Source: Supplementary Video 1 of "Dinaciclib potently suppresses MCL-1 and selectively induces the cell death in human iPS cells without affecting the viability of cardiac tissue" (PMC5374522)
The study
The authors ask how dinaciclib, an inhibitor of cyclin-dependent kinases, acts on undifferentiated human induced pluripotent stem (iPS) cells and on cardiac cells derived from them, with a view to making safer engineered heart tissue.

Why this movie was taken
It is the vehicle control for a companion movie of cells given 50 nM dinaciclib. Human iPS cell-derived cardiomyocytes in a dish were treated with DMSO for 24 h and filmed live. The cells were differentiated in suspension culture and then plated; they were about 23 to 30 days from the start of differentiation. The paper is inconsistent on whether this culture was puromycin-purified or also contained other cardiac cells such as fibroblasts. It appears to be transmitted-light imaging with no fluorescent marker; the brownish colour is not a label. Single panel, original magnification ×10, 29 frames. Frame interval, total duration and scale bar are not given.

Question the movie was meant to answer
What movement, if any, do the control-treated cells show, where in the field, and with what pattern over time?

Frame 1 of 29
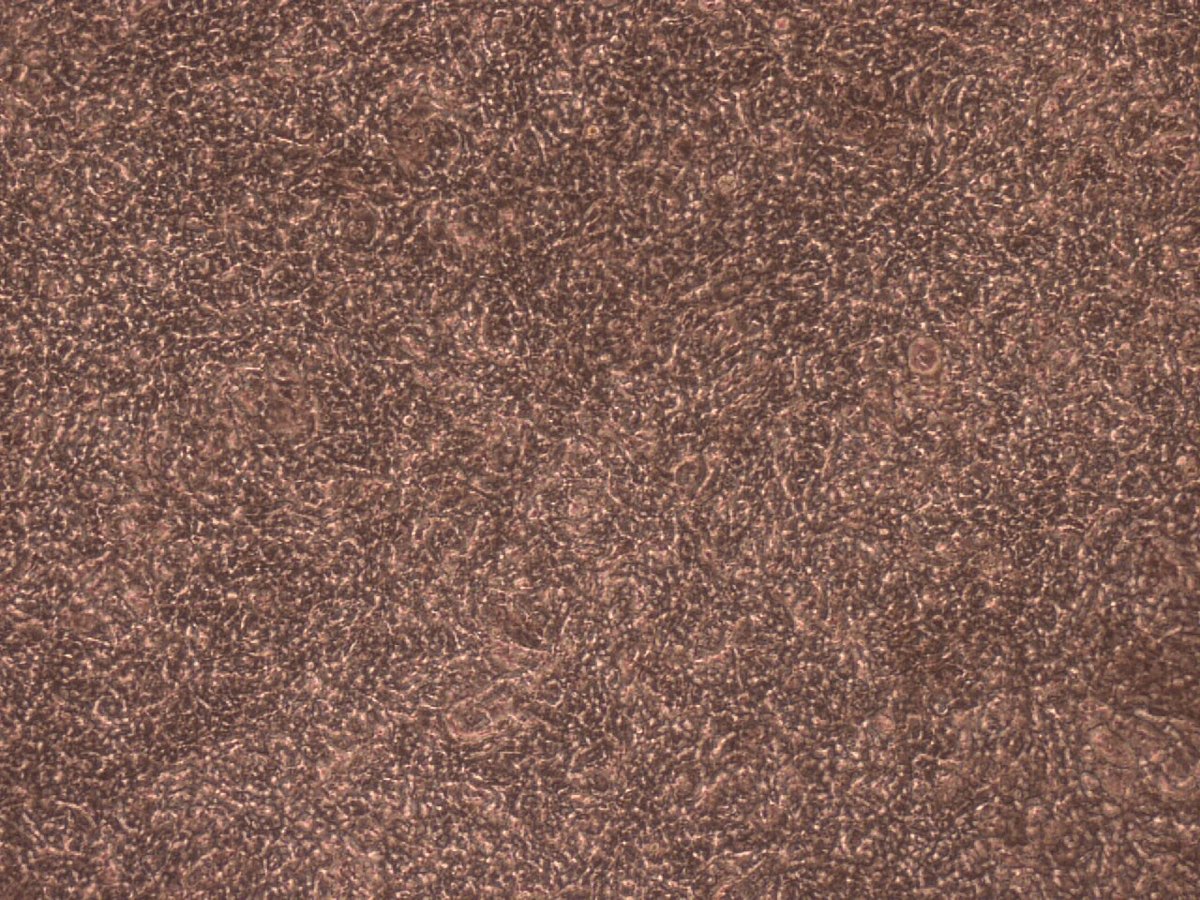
The cells have settled into a dense, essentially confluent sheet after 24 h in DMSO: cell borders and granules, seen by refraction alone, fill the field with no bare gaps, and I see no widespread rounding or detachment that would suggest the vehicle is toxic. A few whorls and ring-like spots, including one rounded body with a bright rim, interrupt the texture; these could be small mounds left from the plated aggregates, vacuoles or single rounded cells, and the image cannot decide.

Human iPS cell-derived cardiomyocytes of this age are known to beat without a nerve or pacing electrode. Spontaneous depolarization opens calcium channels, calcium rises and frees actin for myosin, sarcomeres shorten, and calcium removal lets them relax. Gap junctions pass the depolarization between neighbours, so a well-connected sheet tends to contract together, while fibroblasts, if present, would be pulled along passively or interrupt conduction.

The movie asks whether that machinery still works under vehicle alone, giving the baseline for judging whether dinaciclib spares cardiomyocytes. One frame cannot show beating, or whether this is rest or mid-contraction. Back-and-forth displacement of the same landmarks would reveal it, although a moving landmark may be tugged by contracting neighbours.

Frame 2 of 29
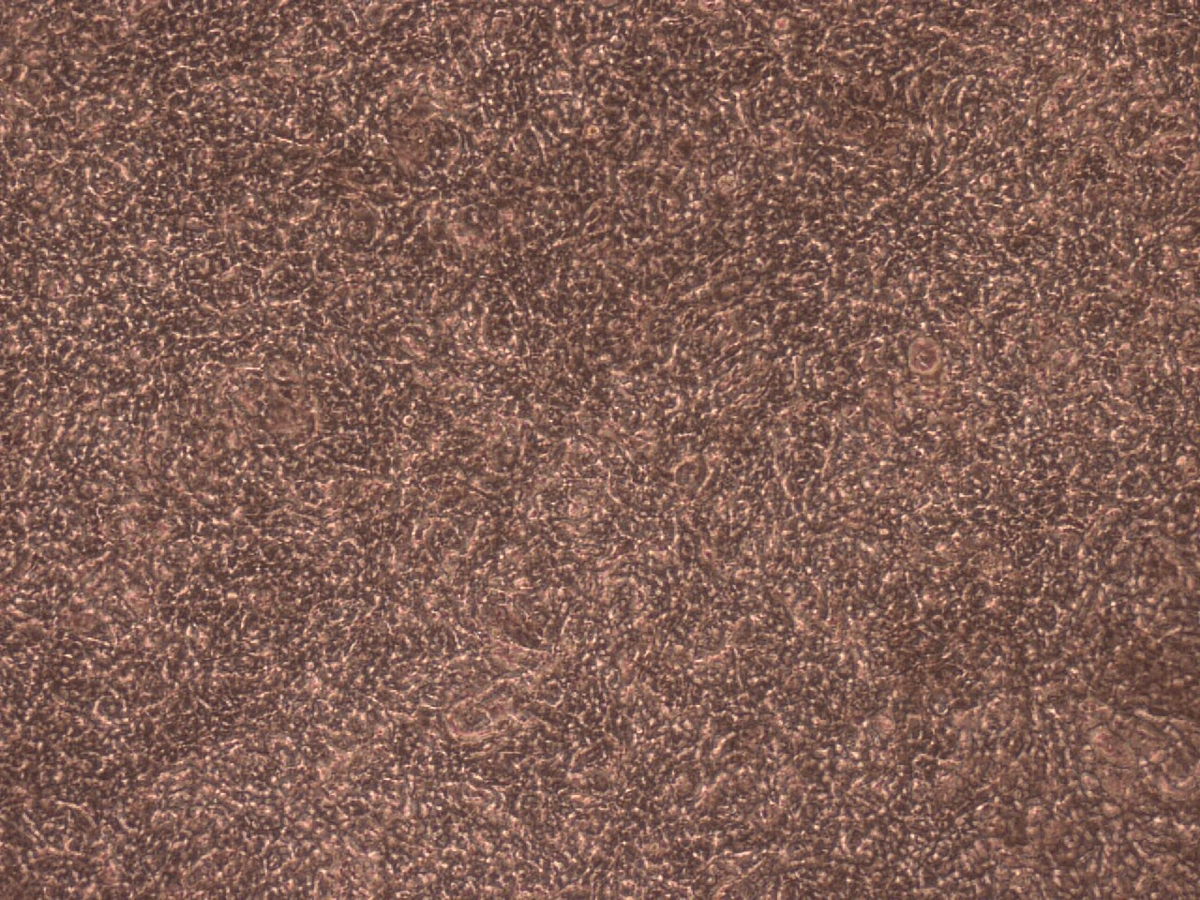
The sheet holds still over this interval, with no contraction I can resolve. The bright-rimmed rounded body, the branching cell borders beside it and the whorls elsewhere keep their positions and spacing, and the slight differences in fine texture toward one side of the sheet are no larger than what image compression could produce. A coordinated shortening would pull neighbouring landmarks toward the contracting region and stretch the cells around it, and neither is evident.

The cardiomyocytes are probably between beats, with cytosolic calcium low and sarcomeres relaxed, but one pair of frames cannot separate diastole from quiescence. Because the frame interval is unknown, two frames could also fall at similar phases of a beat, or a weak contraction could be too small to see at this magnification. This pair therefore gives a provisional resting position against which later displacement can be judged; it does not show that the vehicle has silenced the cells.

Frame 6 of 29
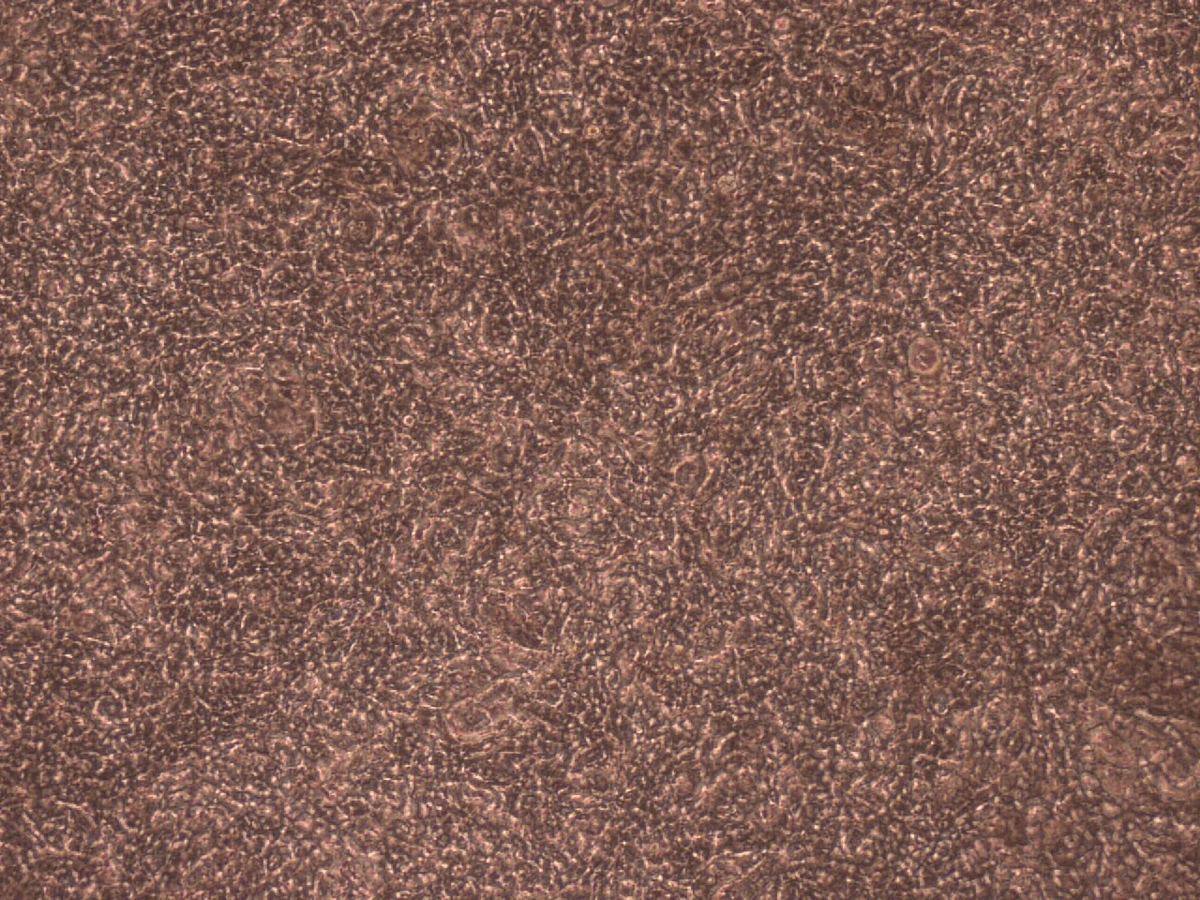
The cardiomyocyte sheet again shows no contraction that I can resolve. The rounded body, the elongated borders beside it and the whorls keep their positions and spacing in every intervening frame, with no shared pull followed by recoil. Fine granule texture varies slightly toward one side of the sheet, but its neighbouring landmarks do not shift with it, so I would not count this as a beat.

The longer stillness makes it less likely that the first pair of frames simply caught matching phases of a large, sheet-wide beat. The cells are probably in a pause between action potentials, with calcium pumped back into the sarcoplasmic reticulum or out of the cell and few cross-bridges bearing force. Quiescence, or shortening too small to see in a dense, adherent layer, remains possible. The intact, attached sheet still gives no sign of vehicle toxicity, but its contractile function is not yet demonstrated.

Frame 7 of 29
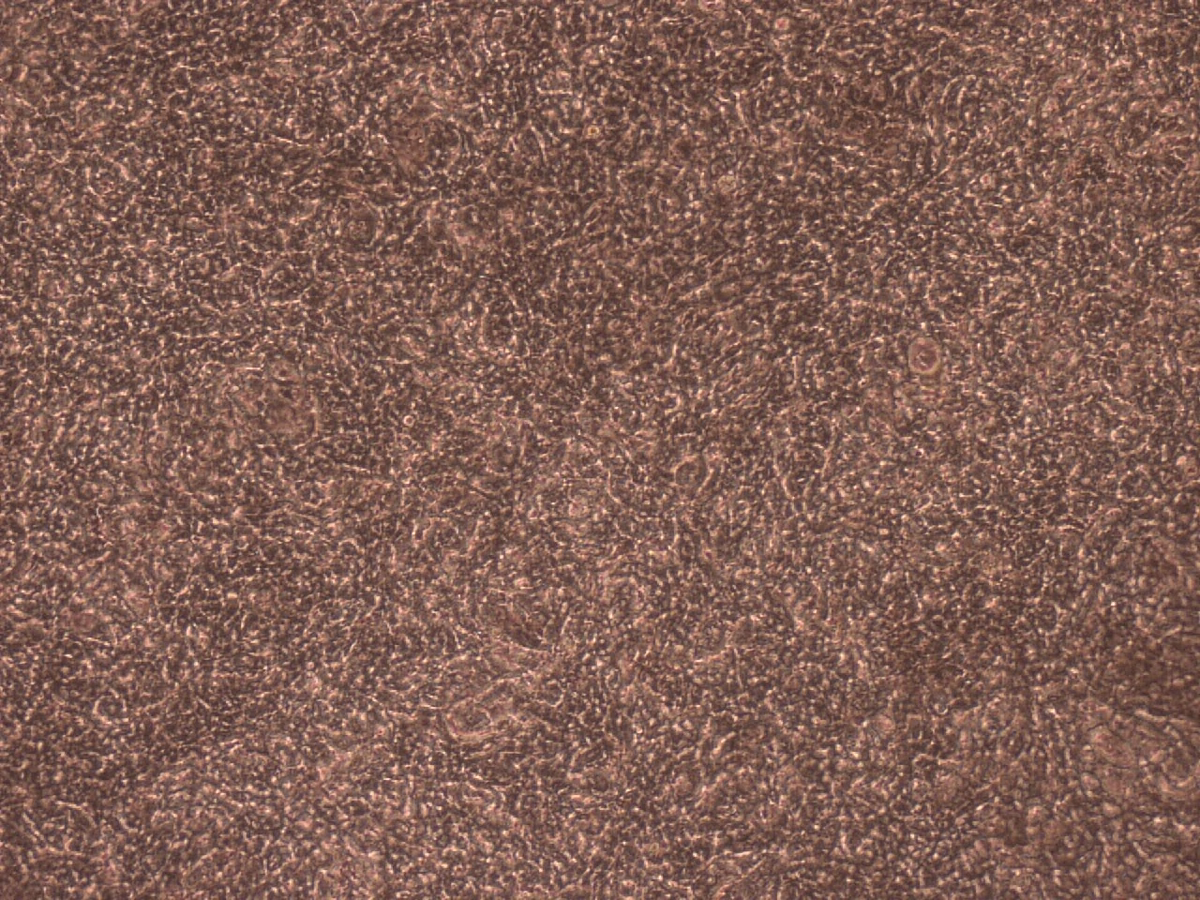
The sheet stays mechanically quiet across this step, with no contraction I can resolve. Between the pale mound-like patch and the darker, spindle-shaped patch, the fine granules and short borders change slightly in contrast, but the small ring-shaped body between them and the curved border beside the darker patch keep their places and spacing. Shortening cardiomyocytes would be expected to draw such landmarks together or drag them in a shared direction.

The contrast change is no larger than the compression flicker seen earlier. A slight thickening of the cells at the start of a beat could also alter refraction before much sideways movement appears, so this area is worth following, but one step cannot support that reading. The cells are probably still relaxed between action potentials, and spontaneous beating under DMSO remains undemonstrated.

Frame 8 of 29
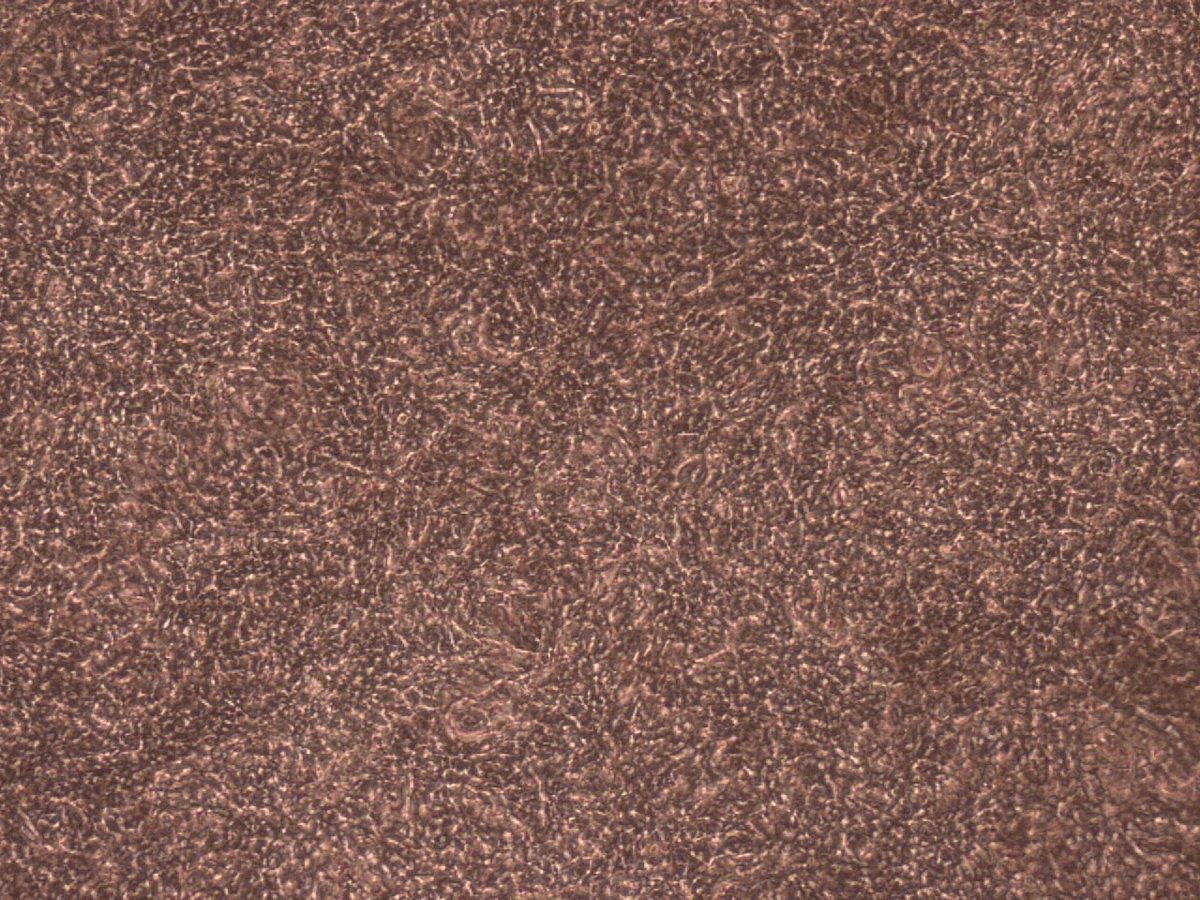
The sheet breaks its stillness in a single frame step, and cardiomyocytes across much of it are probably shortened here. The small ring-shaped body shifts toward the pale mound-like patch and the gap between them narrows by roughly 3%. The large rounded body moves the opposite way, so the cells in the band between these two sides are stretched. The dark spindle-shaped patch and its curved border move too, about as much as the average landmark. The largest local shifts reach nearly 1% of the width of the field. Such opposed, patchy displacement fits internal tension and not a slide of the dish.

Refraction also changes widely: the large rounded body's bright rim fades and curved outlines elsewhere become clearer, as expected if cells thicken or tilt while shortening. A focus change alone would not move neighbouring landmarks in different directions.

The suddenness and breadth suggest that an action potential spread quickly through gap junctions, raising calcium in many cells nearly together. One step cannot resolve a starting point, whether this is the peak, or which cells pull and which are dragged. The earlier stillness now looks more like diastole than quiescence. Recoil toward the resting positions would confirm a beat.

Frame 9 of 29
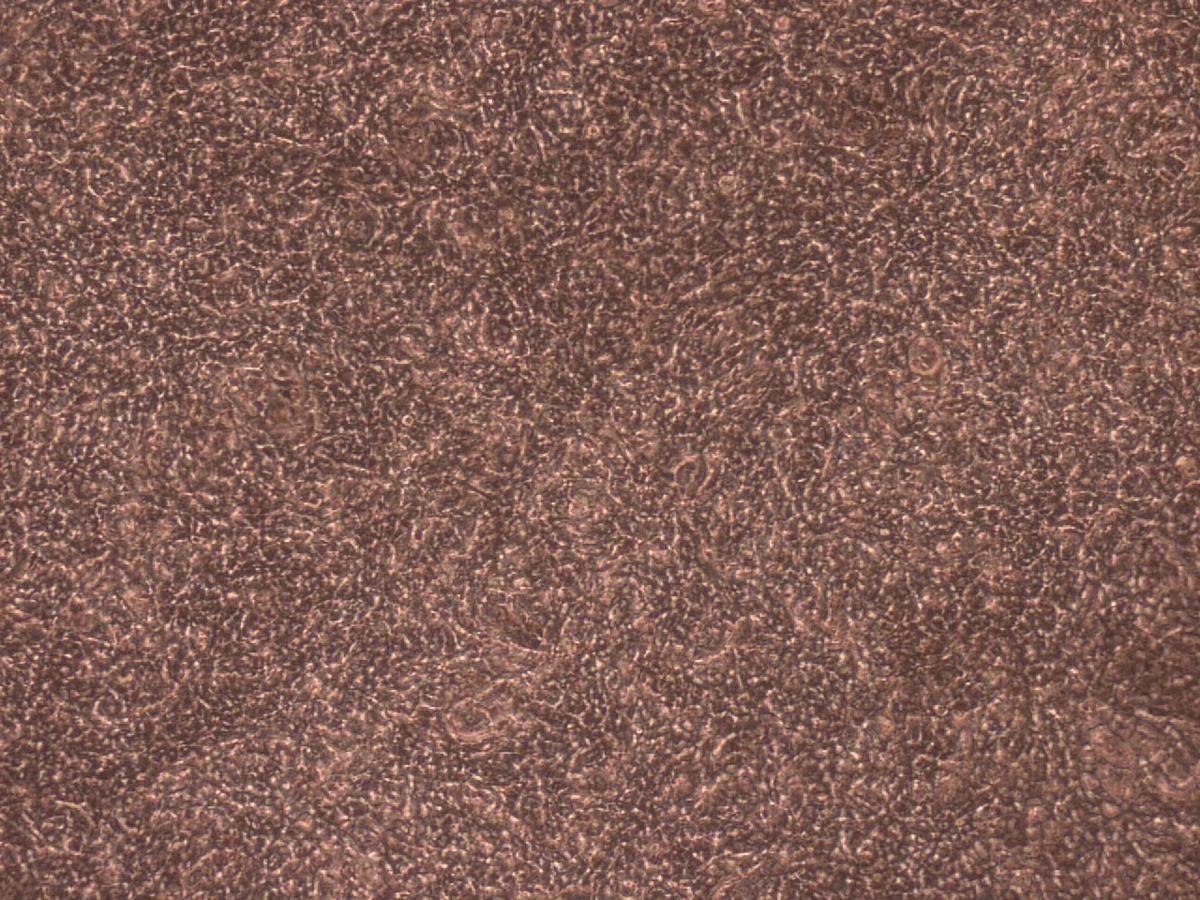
The cardiomyocytes have already relaxed through most of the contraction within this one step. The small ring-shaped body moves back away from the pale mound-like patch, and the large rounded body and the dark spindle-shaped patch with its curved border recoil as well, each against its own earlier pull. Across the sheet only about a fifth of the displacement remains, still pointing the way the cells had been drawn. The resting texture has largely returned, including the rim of the rounded body and most fine borders.

A recoil in which every region retraces its own path fits release of internal tension: calcium is probably being cleared, cross-bridges detach, and the stretched matrix and cell elasticity restore length. A new pull by later-activated neighbours would not be expected to bring so many landmarks close to their starting points together. The sudden excursion and its reversal are therefore best read as one contraction. The small residual displacement means that relaxation is not finished.

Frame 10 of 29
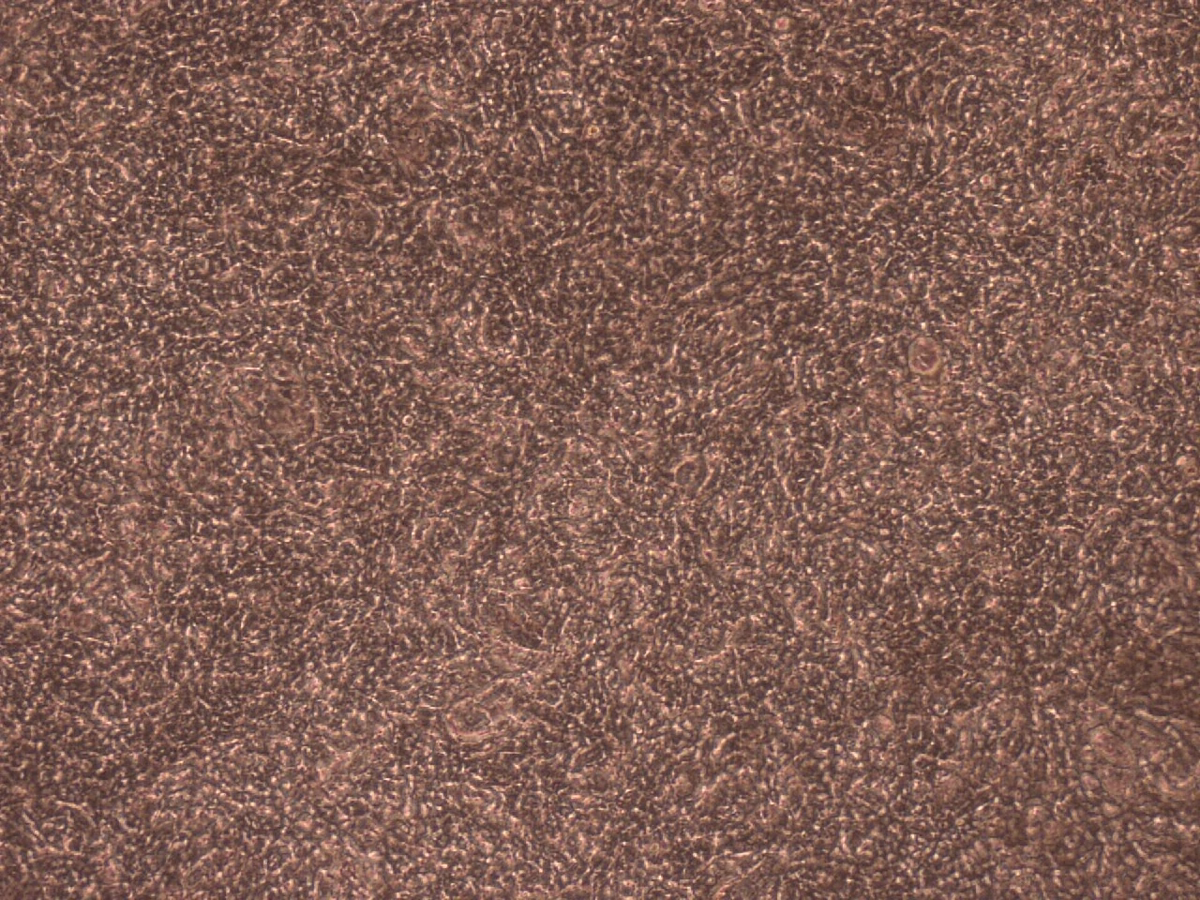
The sheet's recoil slows sharply here, probably because most cardiomyocytes have entered the late, slow part of relaxation. The displacement left over from the contraction roughly halves, so the large rounded body and its neighbours creep the last short distance toward their resting positions, too little to see easily by eye. The rounded body's interior and the fine borders around it become slightly more distinct, as expected if cells are flattening back toward resting thickness.

Underneath, calcium is probably falling as it is pumped into the sarcoplasmic reticulum and extruded, so few cross-bridges still hold force and elastic elements restore the final part of cell length. Because the landmarks already lie close to where they rested before the contraction, a hold near peak shortening would not explain this slowing. In other human iPS cell-derived cardiomyocyte sheets, relaxation motion has also been separated into a fast and a slow phase [PMC7511828], and the step sequence here looks similar.

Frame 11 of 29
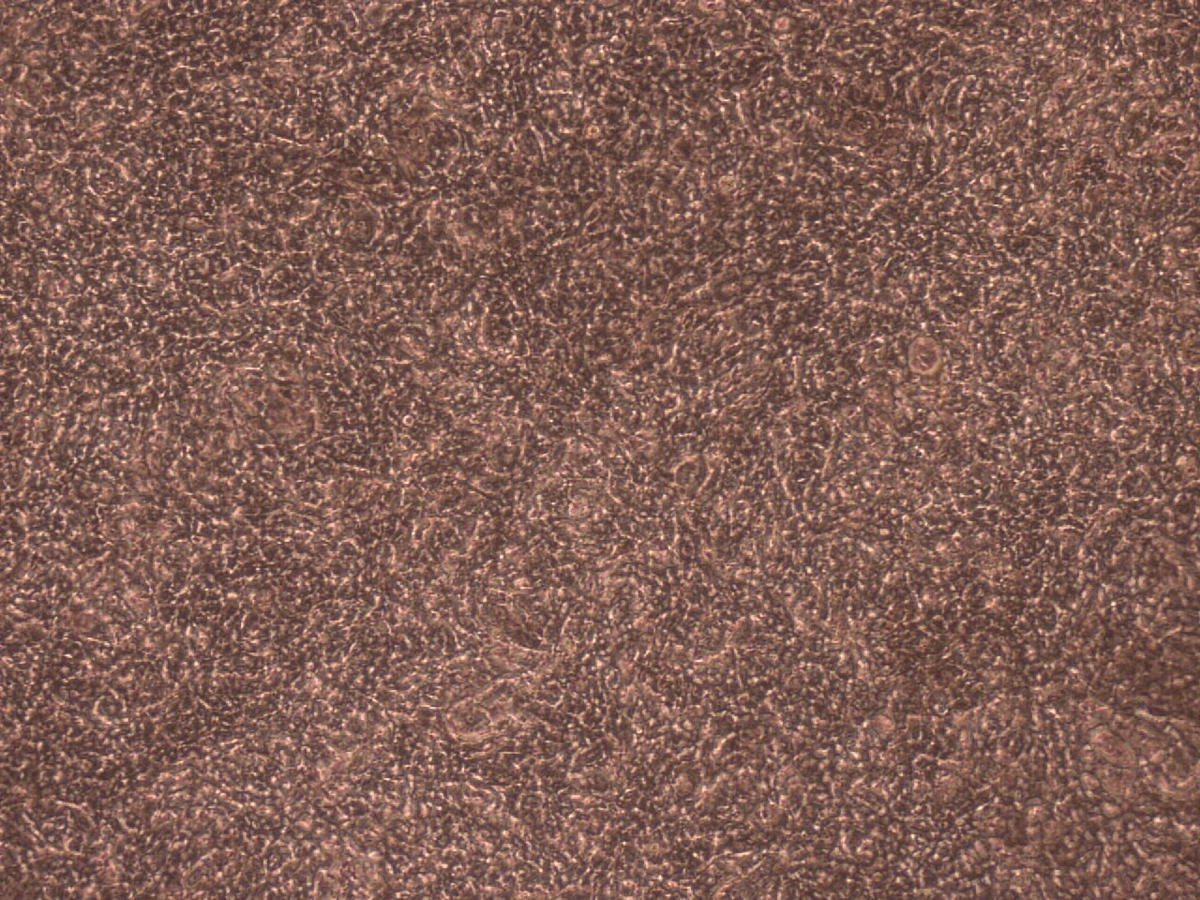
The sheet has come close to a mechanical standstill, and the cardiomyocytes are probably finishing relaxation and re-entering diastole. The small ring-shaped body, the bright-centred body and the large rounded body hold their spacing by eye, and less than a tenth of the contraction's displacement remains across the sheet. The large rounded body's interior looks slightly more distinct and some fine borders differ a little in contrast, which could be the last flattening of the cells but is barely above compression flicker.

Calcium is probably near its resting level with few cross-bridges carrying force, although neither is imaged. The pattern so far is stillness, an abrupt uneven pull, a large recoil one step later and then a slow settling. That fits one spontaneous beat under DMSO with elastic return to the same resting shape. A repeat would be needed to show rhythm.

